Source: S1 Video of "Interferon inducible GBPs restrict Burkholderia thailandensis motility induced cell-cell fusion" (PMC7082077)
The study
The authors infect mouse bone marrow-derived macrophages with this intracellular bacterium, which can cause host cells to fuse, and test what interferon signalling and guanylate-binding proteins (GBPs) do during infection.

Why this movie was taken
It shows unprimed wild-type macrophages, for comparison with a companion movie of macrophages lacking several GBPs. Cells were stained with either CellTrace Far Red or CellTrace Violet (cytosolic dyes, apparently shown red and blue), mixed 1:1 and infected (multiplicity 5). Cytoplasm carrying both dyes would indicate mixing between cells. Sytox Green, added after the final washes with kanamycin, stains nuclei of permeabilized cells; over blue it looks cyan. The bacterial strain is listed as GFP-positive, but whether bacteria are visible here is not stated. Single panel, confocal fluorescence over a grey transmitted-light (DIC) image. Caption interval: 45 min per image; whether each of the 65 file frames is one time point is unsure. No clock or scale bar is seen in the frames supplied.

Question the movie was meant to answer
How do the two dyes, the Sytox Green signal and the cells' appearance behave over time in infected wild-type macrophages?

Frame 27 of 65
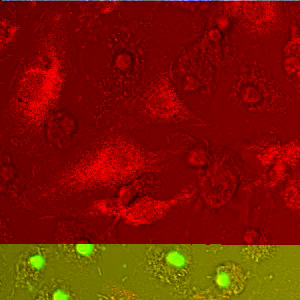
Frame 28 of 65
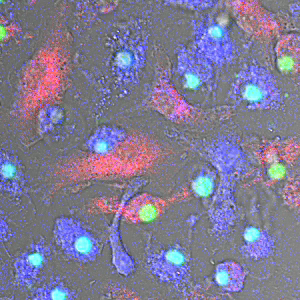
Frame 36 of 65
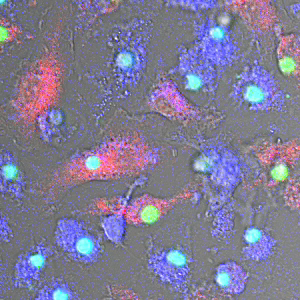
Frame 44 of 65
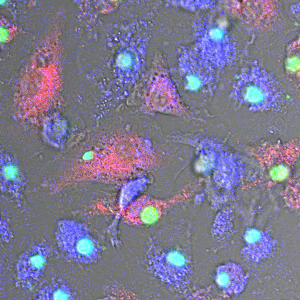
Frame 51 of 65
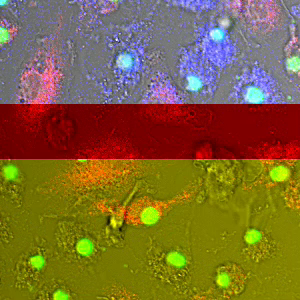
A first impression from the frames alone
Surviving macrophages take lysed corpses apart: nucleus and cytoplasm are separated and handled on different schedules. Seen: the central eater takes Violet corpse material first (about frames 30-33). That material gathers at the eater's far end, while the bare Sytox-positive nucleus stays at the near margin and enters only around frame 36. At the right macrophage, a corpse nucleus moves well away from the place where its cell collapsed at frame 11 and ends up against the live cell. The granular Violet remnant stays put until about frame 49. Known: efferocytosis is usually pictured as uptake of a whole body. Inference: a lysed macrophage may have a nucleus only loosely tied to a flattened, substrate-bound cytoplasmic ghost, so phagocytes strip and process it piecemeal. Two cells show related behaviour, which makes a one-off less likely, but the second has eater and corpse in the same dye.

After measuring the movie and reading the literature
Dead macrophages can be cleared in separate pieces
In three burst macrophages picked out from two movies, the nucleus and the cytoplasm came apart and left at different times while neighbours worked on them, with no fixed order, whereas most dead cells in the wild-type movie simply stayed where they were.

Enclosure of the corpse parts could not be tested: both movies are single-plane, without membrane markers or inhibitors. What can be tested is whether nucleus and cytoplasm move and disappear together. In three of three corpses followed in detail they do not, but these were chosen, and only one shows both parts entering an eater.

Most burst macrophages in the wild-type movie lie where they died. Fifteen corpse nuclei tracked to the end moved at most 9 pixels, about 5 of which are drift, and none shrank by more than 12%. Contact alone does not change this: one red corpse is crossed by a live Violet cell for most of the movie and keeps its nucleus.

The central Far Red macrophage lies beside a Violet corpse for 28 frames without visible uptake. Between frames 29 and 34 the corpse loses about two thirds of its Violet, and Violet appears inside the eater and then at its far pole, though only about half the lost signal is recovered there. The nucleus stays put to frame 32, the ring around it turns from Violet to Far Red at 33-36, and its bright DIC edge goes at 36. It then shrinks from 192 to 6 pixels, as digestion would give.

At the right, a nucleus moves from 19 to about 70 pixels away from its granular remnant, which stays still until it goes between frames 48 and 49. Its uptake is not seen; it stays defocused at the live cell's edge. Because both cells share a dye, the patch might be a retracting tail.

The knockout movie supplies a two-colour case the first reader did not have. A nucleus with a rim of Far Red cytoplasm jumps onto a Violet macrophage in one interval and shrinks away in about six frames. The rest stays behind, declining gradually and gone by about frame 11; who took it is unknown. Here the nucleus went first. The order is therefore one to one, and a cytoplasm-first schedule is not supported.

The simplest account is a nucleus loosely joined to an adherent ghost, with neighbours removing whatever comes free. Cell fusion fits poorly, because the dye stays in a discrete patch and the corpse was already permeable. Tethering, type of death and digestion are inferred.

The source paper's text passages and Figs 1, 2, S3 and S4 do not describe corpse clearance. Piece-by-piece engulfment of large necrotic cells is in print, as is uptake of pyroptotic cells by macrophages. What remains is three live examples in which nucleus and cytoplasm part, a modest addition to known behaviour; the search is incomplete.

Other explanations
1. Whole body taken up, then sorted inside one phagosome. For: single plane, so a deep cup could hide the nucleus. Against: in f29-32 Violet is already at the far pole while the nucleus is unmoved with a Violet ring, and its DIC halo persists to f35; in S2 part of the corpse is plainly left outside. Likelihood 0.1 for the central cell.
2. Bacterially induced fusion and dye mixing. For: this bacterium fuses cells. Against: Violet stays in a discrete patch and fades, and the corpse was Sytox-positive from frame 1. Likelihood 0.03.
3. The right granular patch is a tail of the live cell that retracts at f49. For: same dye; the live cell reaches over it in f14-24; it goes in one interval. Against: it lies at the collapse site, has the texture of other ghosts, and holds signal and position for about 35 frames while the live cell changes shape. Likelihood 0.2; if true, the count falls to 2 of 2.
4. The right nucleus is dragged on the live cell's surface and not eaten. For: defocused, at the edge, never seen enclosed. Likelihood 0.6; it leaves separation standing but not uptake.
5. Drift, focus or bleaching as the main cause. Drift is about 5 px and 15 comparison nuclei are stable; focus does affect the right nucleus late on, and red dims in the eater. Likelihood 0.03.

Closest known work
NEAREST OPENED: PMC6396166 (passages). Citing Krysko et al. 2003 (EM of L929 cells, not read), it states that large necrotic cells are engulfed piece by piece by a macropinocytosis-like process. Same: piecemeal uptake of lytic corpses. Left as new: three live-tracked infected macrophage corpses in which nucleus and cytoplasm part and go at different times, without a fixed order.
PMC6796833 (passages): pyroptotic and necroptotic cells are engulfed efficiently by live peers and BMDMs. Differs: uptake scored by dye at 4 h, not by corpse part.
PMC11695261 (passages): ruptured macrophages had lost cortical actin and nuclei, and filopodia-crowned remnants persist. Same: nucleus and remnant separable. Differs: no stepwise removal.
PMC5319838 (passages): macrophages internalise dead infected macrophages in Mtb time-lapse. Differs: no nucleus/cytoplasm split in the passages read.
PMC10084608 (passages): review; no separate nuclear uptake found in the passages read.
PMC8406320 (search listing only): GBPs and B. thailandensis giant cells.
PMC5030797: not available.

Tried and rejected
Green minus red as a Sytox measure lost the nucleus inside red cytoplasm; replaced by a raw green threshold. Too small a search radius lost the nucleus in f33-42; widened in a check. Three comparison tracks in a check (lower right, bottom, red) failed from wrong start points; the automatic tracking of a check replaced them. A cytoplasm-first rule was rejected on S2. Uptake of the right nucleus was rejected as not shown. Calling the comparison nuclei 'untouched' was dropped, because at least one is crossed by a live cell. Checks were refused by the search quota, so the literature search on separate nuclear uptake is incomplete.

